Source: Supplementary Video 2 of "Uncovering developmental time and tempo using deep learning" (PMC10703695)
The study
The authors train a neural network to compare images of embryos and estimate developmental age, and use it to study how temperature affects developmental tempo in two fish species, zebrafish and medaka. Reference temperatures are 28.5 °C for zebrafish and 28.0 °C for medaka.

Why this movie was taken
It shows both species kept well below their reference temperature. Left panel: zebrafish embryos at 22 °C. Right panel: medaka embryos (Cab strain according to the methods) at 18 °C. The zebrafish line is not stated. No drug treatment or fluorescent marker is described; images are greyscale, taken with a ×2 objective in multiwell plates. The printed clock runs from 00:00 to 47:54 hours, about 6 min per distinct frame (calculated from the clock); whether zero is fertilization or the start of imaging is not stated. Zebrafish were imaged for 24 h and medaka for 48 h: after 24 h the left panel is only the last zebrafish frame repeated, so it carries no new information. Scale bar 500 µm.

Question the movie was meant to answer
How do zebrafish embryos at 22 °C and medaka embryos at 18 °C fare over the recording, and what changes are seen in each, and when?

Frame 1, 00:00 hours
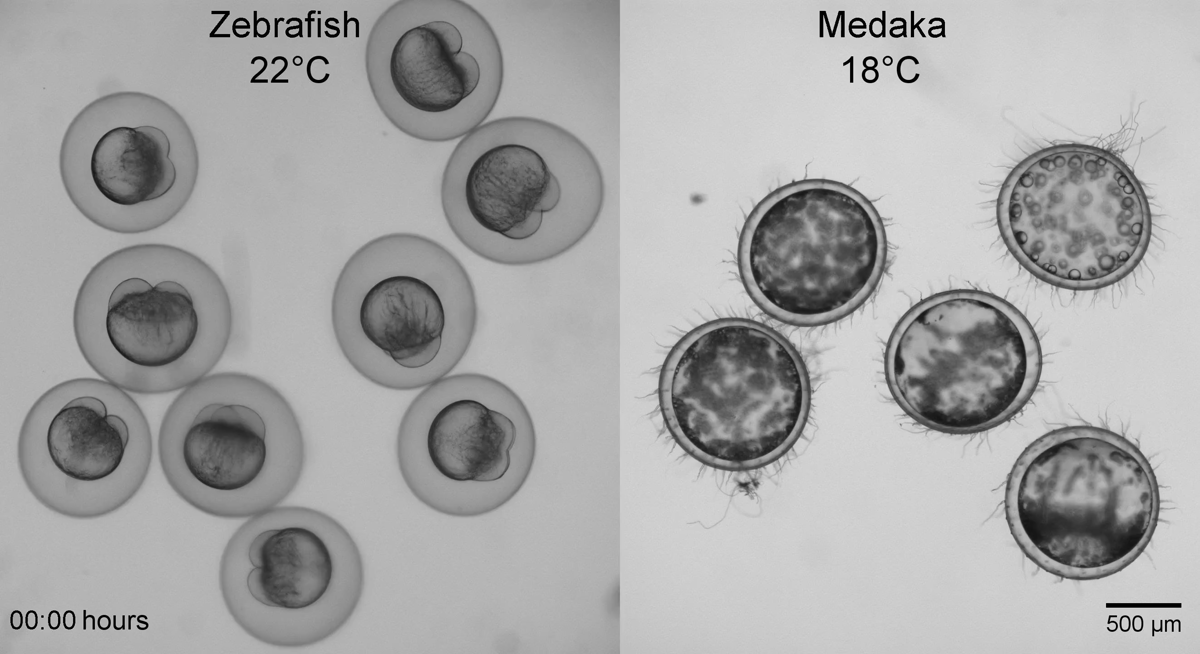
Each zebrafish embryo is a small cap of dividing cytoplasm on one large yolk cell, inside a chorion lifted away by a wide fluid-filled perivitelline space. Early divisions cut only the cap (meroblastic cleavage) and run on maternal proteins and RNA, so their pace depends largely on how fast that stored machinery works. Medaka cleave in the same way, but within a tighter, tougher chorion bearing hairs and attaching filaments, over a yolk carrying oil droplets. Cold slows the enzymes and cytoskeletal dynamics behind each step; the experiment probes how far development continues in each species well below its reference temperature.

The nine zebrafish have just begun cleavage. Many show two rounded blastomeres parted by a furrow, indicating about the two-cell stage, although side views could hide a second pair. Streaks in the yolk probably mark channels carrying cytoplasm into the cap.

The five medaka differ. One has clear yolk with large oil droplets still scattered around it, as expected early, before they gather at the vegetal pole. The other four contain dark, mottled material that hides any cap. At the rim of at least two of these eggs it resolves into small round beads, so it is probably the same oil dispersed as many fine droplets, which scatter more light. Coagulating yolk in a damaged egg would be the other possibility, so their stage and viability are not yet settled.

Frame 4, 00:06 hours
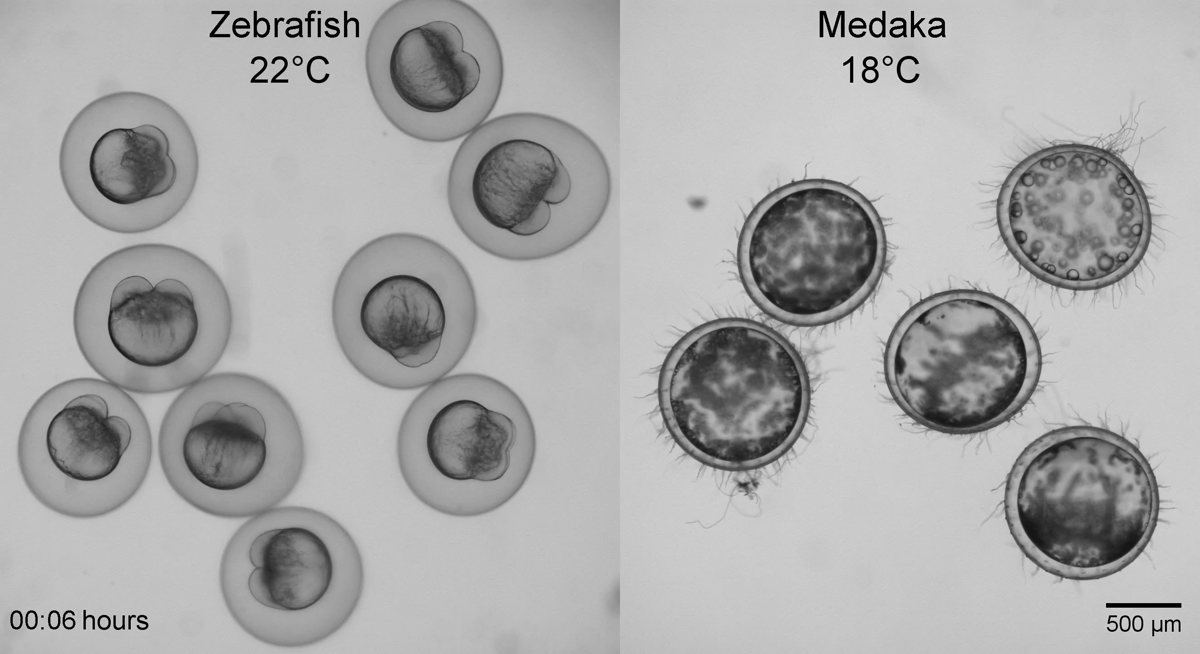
The zebrafish blastomeres are partway through a cell cycle, mostly reshaping. In the embryo seen most squarely from the side, the two blastomeres have become taller and rounder, the cleft between them is steeper, and the yolk beneath is slightly narrower. Another near the edge of the group shows a wider notch. One embryo gains a faint second outline along one of its lobes, probably the second furrow beginning to separate a pair of cells in depth. The actomyosin cortex is probably tightening and rounding each cell, while cytoplasm continues to move from yolk to cap. The granular yolk-cytoplasm border has become more irregular, which fits such flow but does not show it directly. Early cycles take about 15 min at 28.5 °C and should be longer at 22 °C, so little new cleavage in six minutes is expected.

The clear medaka egg keeps its scattered droplets, and three of the dark eggs barely change. In the fourth, the dark band has spread and broken up, so its contents can still move; rotation of the yolk or flow of oil-laden cytoplasm could each cause this, and it does not prove viability.

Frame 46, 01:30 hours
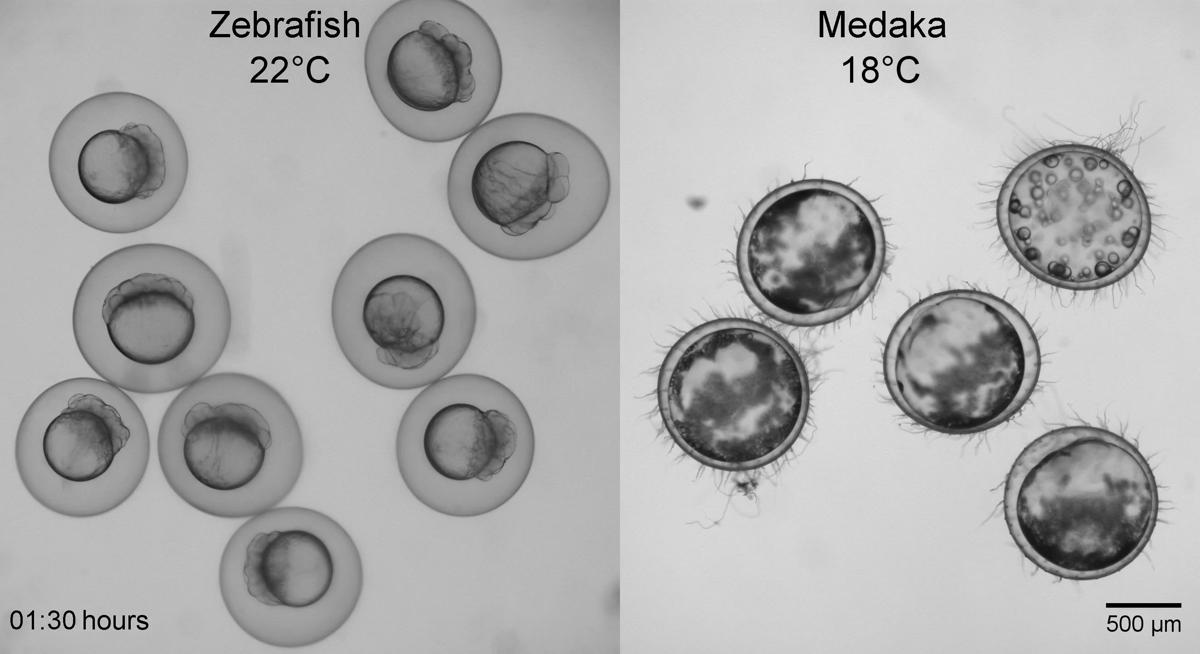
The zebrafish embryos keep cleaving at 22 °C: the two rounded blastomeres of the side-view embryo have become a broad cap of several small lobes, and the other eight show similarly scalloped caps. In the embryo whose furrows are easiest to follow, the second cleavage shows at about 00:18–00:24, the third at about 00:48 and the fourth near 01:18, so a cycle lasts about half an hour, roughly twice the 15 minutes typical at 28.5 °C, and gives about 16 cells by now. The caps subdivide without cell growth, while several yolks become smoother and less granular near the cap, probably as cytoplasm drains into it.

The medaka are beginning to cleave. In the upper-left dark egg, a lens-shaped cytoplasmic cap rises between yolk and chorion by about 00:24–00:36, and faint lines, probably furrows, cross it by 01:00–01:30. The lower-left egg exposes a pale double dome with a cleft, and the central egg a thin cap at one edge. Meanwhile the dark material clears away from the caps, which fits fine oil droplets being carried toward the opposite, vegetal pole. In the clear egg, droplets become fewer and larger, so they are coalescing, and a large faint rounded outline, probably a blastomere, lies face-on beneath them.

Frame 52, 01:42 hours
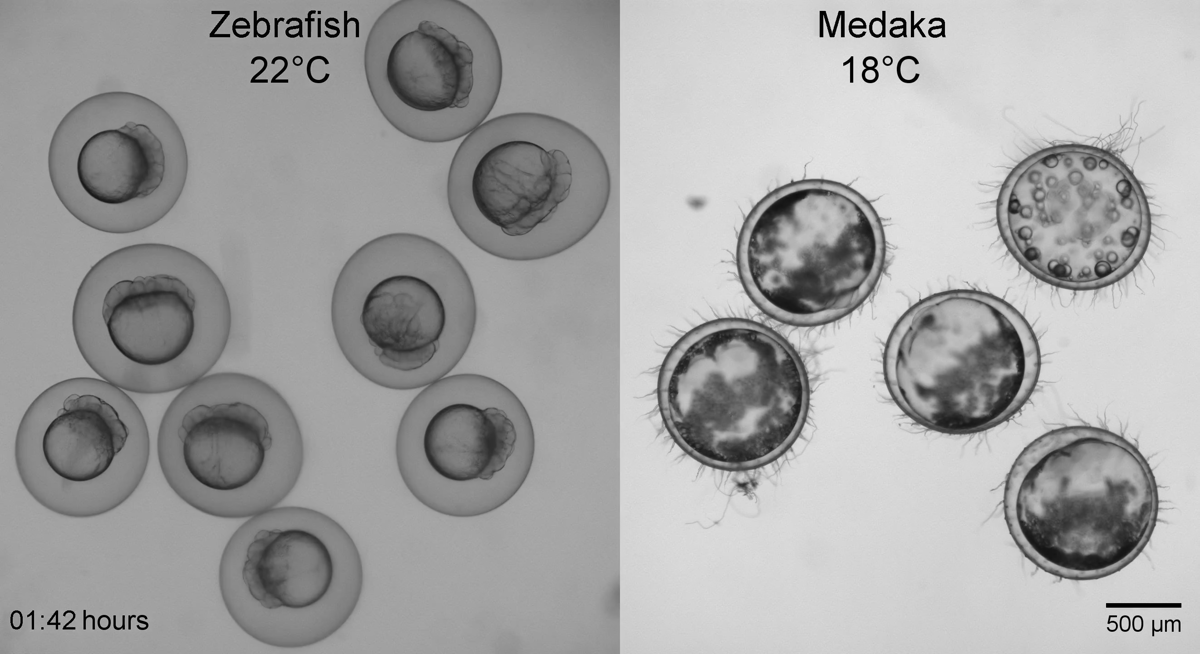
The zebrafish caps are passing through another phase of cleavage. In the embryo nearest the upper edge of the group's right side, two separate clusters of large blastomeres have joined into one continuous, finely scalloped cap; new furrows probably account for part of this, though a slight rotation could expose more cells. In the side-view embryo, the cap has changed from an even dome to a flatter-topped mound with a shallow dip and fuller flanks, while the yolk beneath has become rounder. Cortical tension probably rises and falls with each division, so blastomeres round up and then settle against their neighbours. Scaling the usual 15-minute cycle by the published temperature relation predicts about 23 minutes at 22 °C, and the furrows seen so far are nearer half an hour apart, so a 12-minute interval should catch only part of a cycle. The whole zebrafish field dims during these minutes, so darker caps here are not a tissue change.

In the clear medaka egg, two rounded masses parted by a bright gap now show face-on, probably blastomeres or pairs of them on either side of a cleavage furrow. The caps of the upper-left, lower-left and central eggs keep their outlines while the dark oil shifts only slightly.

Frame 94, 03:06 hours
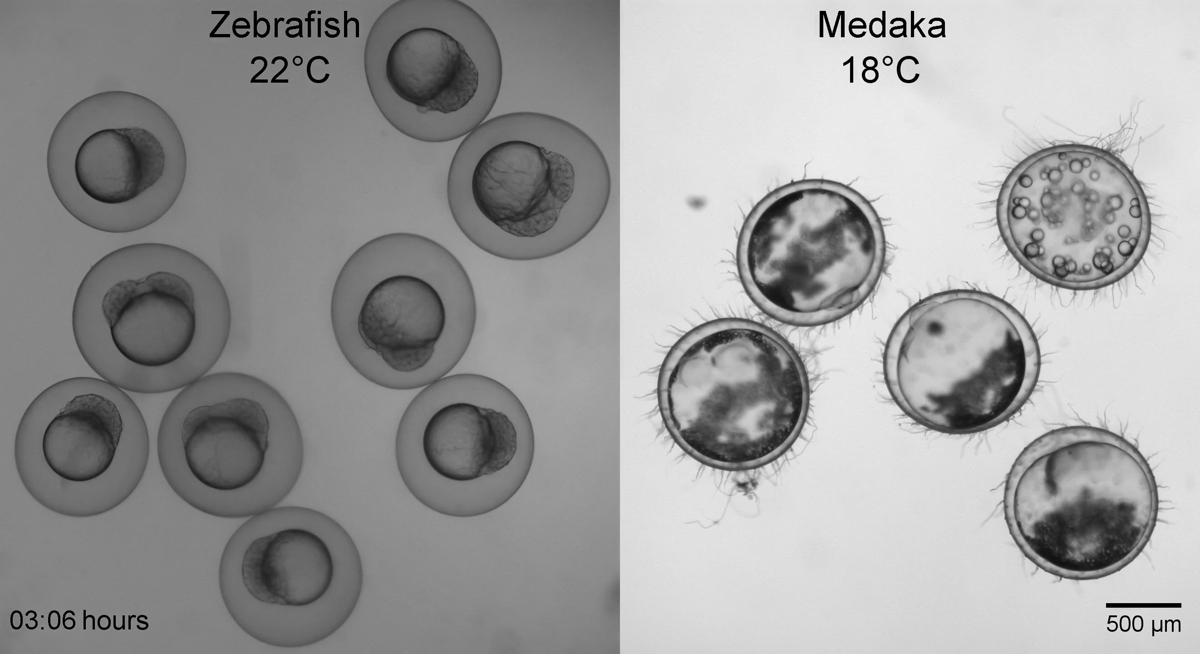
The zebrafish embryos are still cleaving: a similar volume of cap is being partitioned into many more, smaller cells, so the coarse scallops have given way to smoother, finely grained mounds. Cycles of about half an hour would allow roughly three divisions in these 84 minutes, which fits the finer texture, though cells cannot be counted. Several caps are lopsided, and the side-view cap has separated into two mounds with a deep dip between them. The embryo whose clusters had joined again shows two masses, so that joining was not lasting. Its dip lies about where its first furrow parted the first two blastomeres, so the halves may never have adhered well. Cold may be weakening furrow completion or cell adhesion, although poor egg quality could do the same and viewing angle contributes.

The medaka are cleaving too, while their oil moves away from the cap. In the upper-left egg, the lens becomes two rounded blastomeres with a clear furrow by about 02:18–02:30. The central egg's cap bulges at one edge opposite the gathering dark mass, although one dark clump is left behind on the cap side, and the lower-right egg shows a broad pale-grey cap above its oil. In the clear egg, droplets move inward from the margin. This opposite movement of cytoplasm and oil polarises the egg into animal and vegetal ends.

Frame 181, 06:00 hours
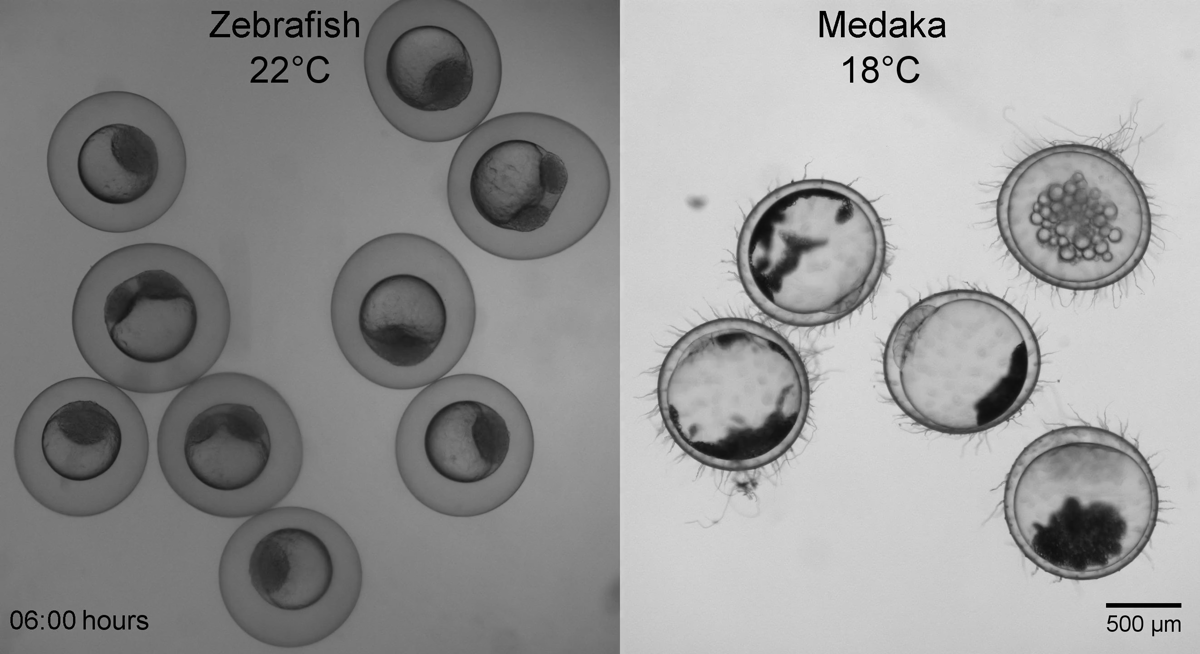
The medaka embryos are polarised, with a cleaving cap at one pole and oil at the other. In the central egg, the lens-shaped cap is crossed by new furrows, visible from about 04:18, and stands opposite the shrinking dark mass; the isolated dark clump left the cap side and joined that mass between about 04:18 and 04:42. Two of the other dark eggs show a similar pale cap opposite the dark material, which is probably crowded fine oil droplets being carried to the vegetal pole. Other medaka work links such transport to cortical microtubules. The clear egg's larger droplets converge into one cluster, most quickly from about 04:18 to 05:06, consistent with a view along the animal–vegetal axis.

The zebrafish blastoderms become smooth, dense and compact over rounder yolks, as expected around sphere to dome stage. Smaller, tightly packed cells probably scatter more light. By published temperature scaling, transcription of their own genome should have begun. Three embryos now carry two cell masses joined by a thin bridge and another has a lopsided cap, so those irregularities persist in a good part of the group.

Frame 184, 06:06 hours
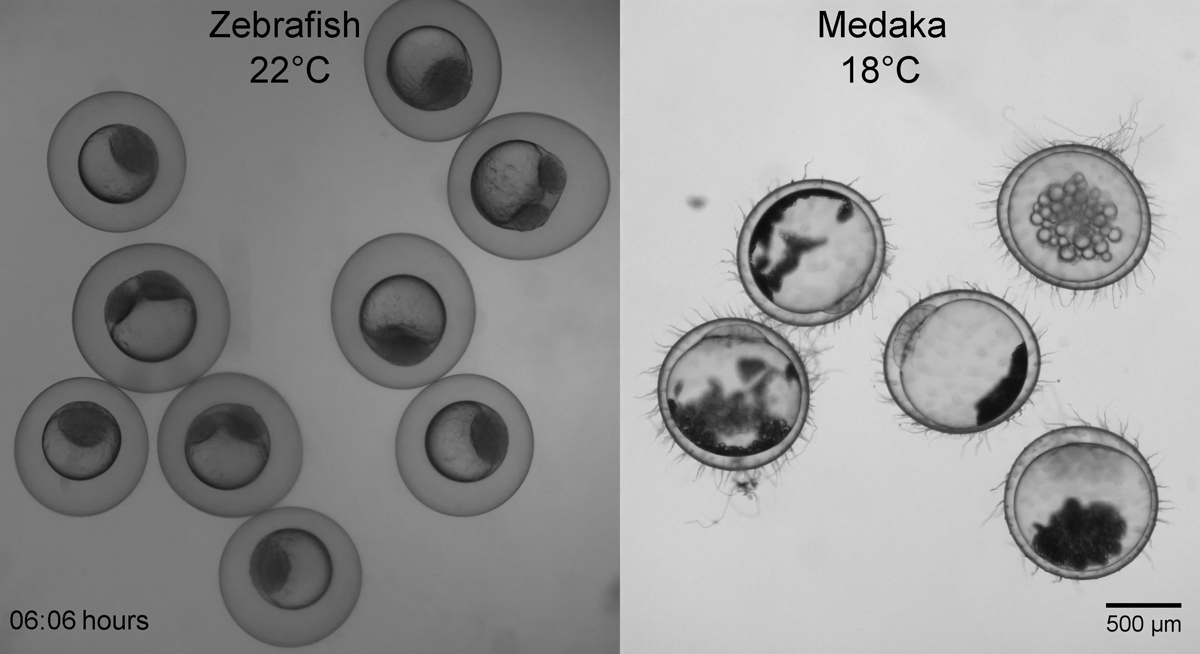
The lower-left medaka egg has rolled inside its chorion, a sudden reorientation rather than six minutes of development. The chorion's hairs keep their places while the contents shift together: a lens-shaped cell cap with faint internal borders now stands in profile, and the dark mass that hugged the far edge spreads partly out of focus across the yolk. Scattered dark patches have moved too. Slow transport to the vegetal pole could not move so much so fast, and the other four eggs barely change.

The cause is probably buoyancy. Oil collecting at one side shifts the egg's balance until it slips round in the perivitelline fluid; a small disturbance or a cortical contraction could also trigger it. Tiny round droplets now resolve at the mass's margin, which strengthens the fine-oil-droplet interpretation, and the cap opposite supports a polarised, cleaving embryo.

The zebrafish blastoderms show no clear advance, as expected over six minutes at 22 °C, and the embryos with two cell masses remain split.

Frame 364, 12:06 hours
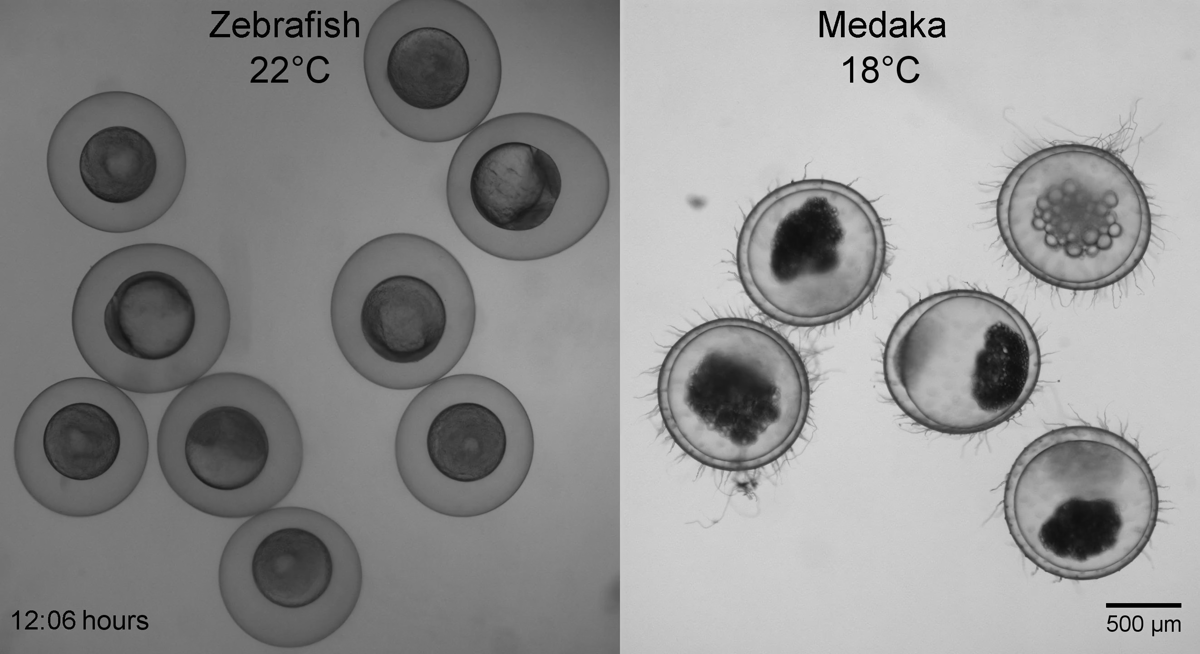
The zebrafish blastoderms are thinning and spreading over the yolk, so epiboly has begun at 22 °C, but it lags. Bulging caps become flush with round embryos. Several embryos also roll by about 07:40–09:00 until the cap faces along the viewing axis. From about 10:00–11:00 many show a pale central disc, either a thin cap centre over bulging yolk or yolk not yet covered at the far pole. Published scaling predicts roughly 75–80% epiboly now, but the embryos seen from the side have the margin near the equator or short of it. The side-view embryo's two mounds have become one continuous sheet with a wavy margin, and the bottom-centre embryo's masses have also merged. A third, at the group's upper right, still has a pale wedge between its two masses and most of its yolk bare. Early irregularity is thus repaired in some embryos but may delay spreading in others.

The medaka oil droplets keep gathering: the upper-left egg's dark loop closes into one mass by about 11:00–12:00. Eggs also turn gradually, as buoyant oil might cause. The central egg's cap loses its visible furrows and becomes a dense haze, probably through further cleavage plus defocus. No medaka shows clear epiboly yet.

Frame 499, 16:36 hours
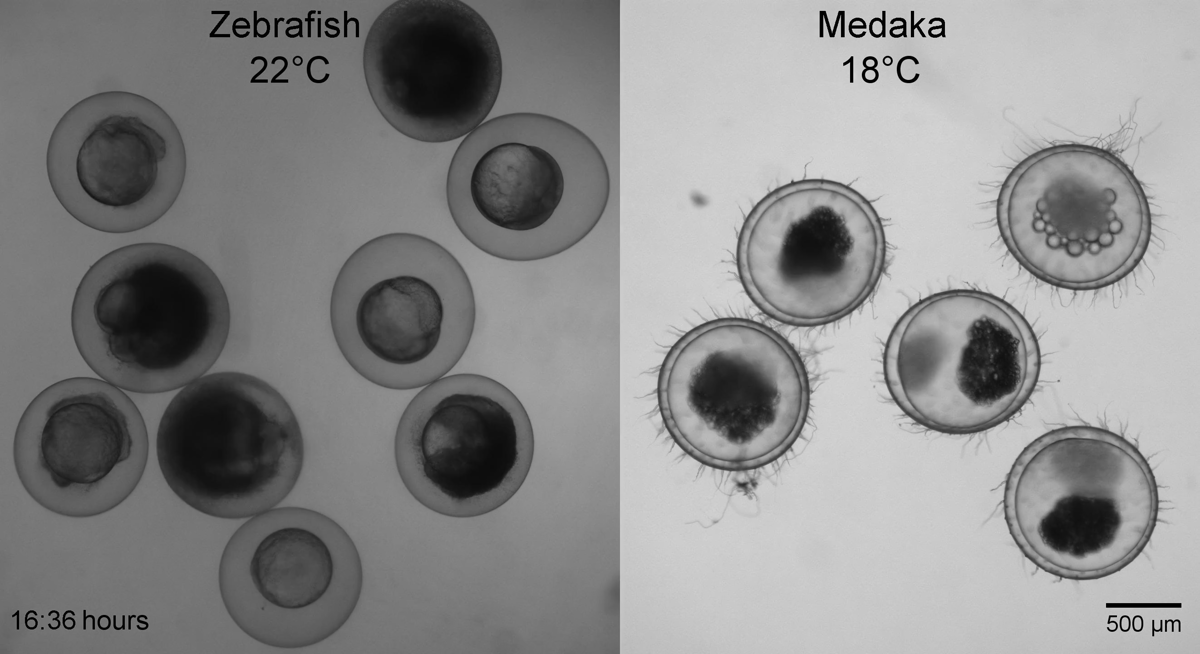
The zebrafish are failing: in four of nine, probably the yolk cell ruptures and its proteins precipitate in the perivitelline fluid, filling much or most of the chorion with opaque material. Epiboly had stalled near mid-yolk beforehand. The upper-left embryo rolls suddenly into side view at about 12:30 and the lower-right one by 13:36, and both leave about half or more of the yolk bare. Cells then leave the blastoderm: a lobe is shed from the far-left embryo by 14:48, the lower-right cap bulges by 15:06, and ragged tissue surrounds the uppermost embryo by 15:42. Opaque material spreads from about 16:06, and in the bottom-centre embryo only at about 16:30. The far-left embryo stays ragged without darkening, so tissue disintegration comes before massive yolk coagulation.

Weak adhesion or continued tension at the blastoderm margin could tear the yolk membrane. In zebrafish lacking maternal MAPKAPK2, the margin constricts at 50% epiboly and the yolk cell bursts (PMC2652113), so a mechanical failure at this stage is plausible, but cold damage and poor clutch quality cannot be separated here.

The medaka remain intact. The central egg's cap and oil mass shift inward together, probably by rotation; the upper-left oil mass compacts slightly, without clear epiboly.

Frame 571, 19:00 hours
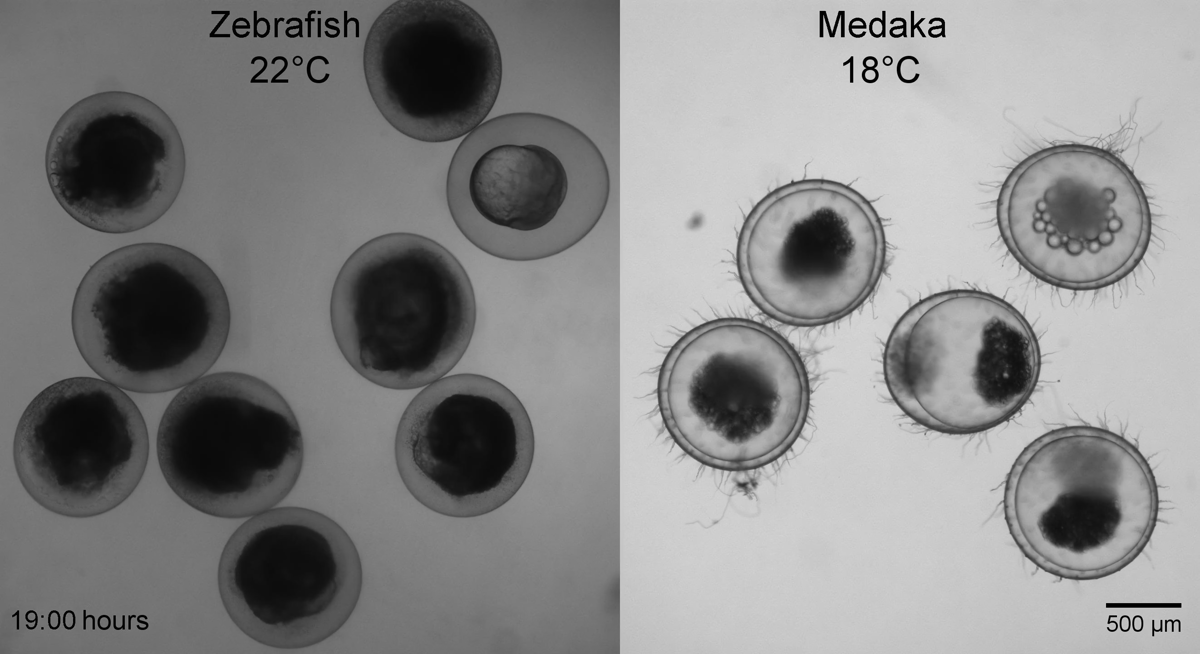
The zebrafish are dying in quick succession: eight of nine chorions are now opaque, up from four. One embryo shows the sequence best. A lobe pushes out at its lower margin by 17:24 and enlarges for over an hour while the yolk stays translucent, then the whole egg darkens between 18:36 and 19:00. Slow local tissue failure therefore precedes abrupt yolk release. Probably the yolk membrane gives way and yolk proteins, poorly soluble in dilute fluid, precipitate. The bottom embryo takes the same course faster, ragged at 17:00 and dark by 17:24. The lone survivor is indenting at its blastoderm margin, perhaps as a contractile actomyosin ring squeezes a yolk still largely bare.

The central medaka's blastoderm is probably breaking up. Its smooth grey cap fades within about 20 minutes, between 17:00 and 17:18, before the egg tilts its oil outward. From about 17:36 dark, mottled material appears instead, and by 18:12 it lies partly in the widening gap between yolk and chorion, as shed cells would, while the yolk boundary stays sharp. As in the zebrafish, tissue fails while the yolk still holds, although the tilt also changes the view. The other four medaka change little.

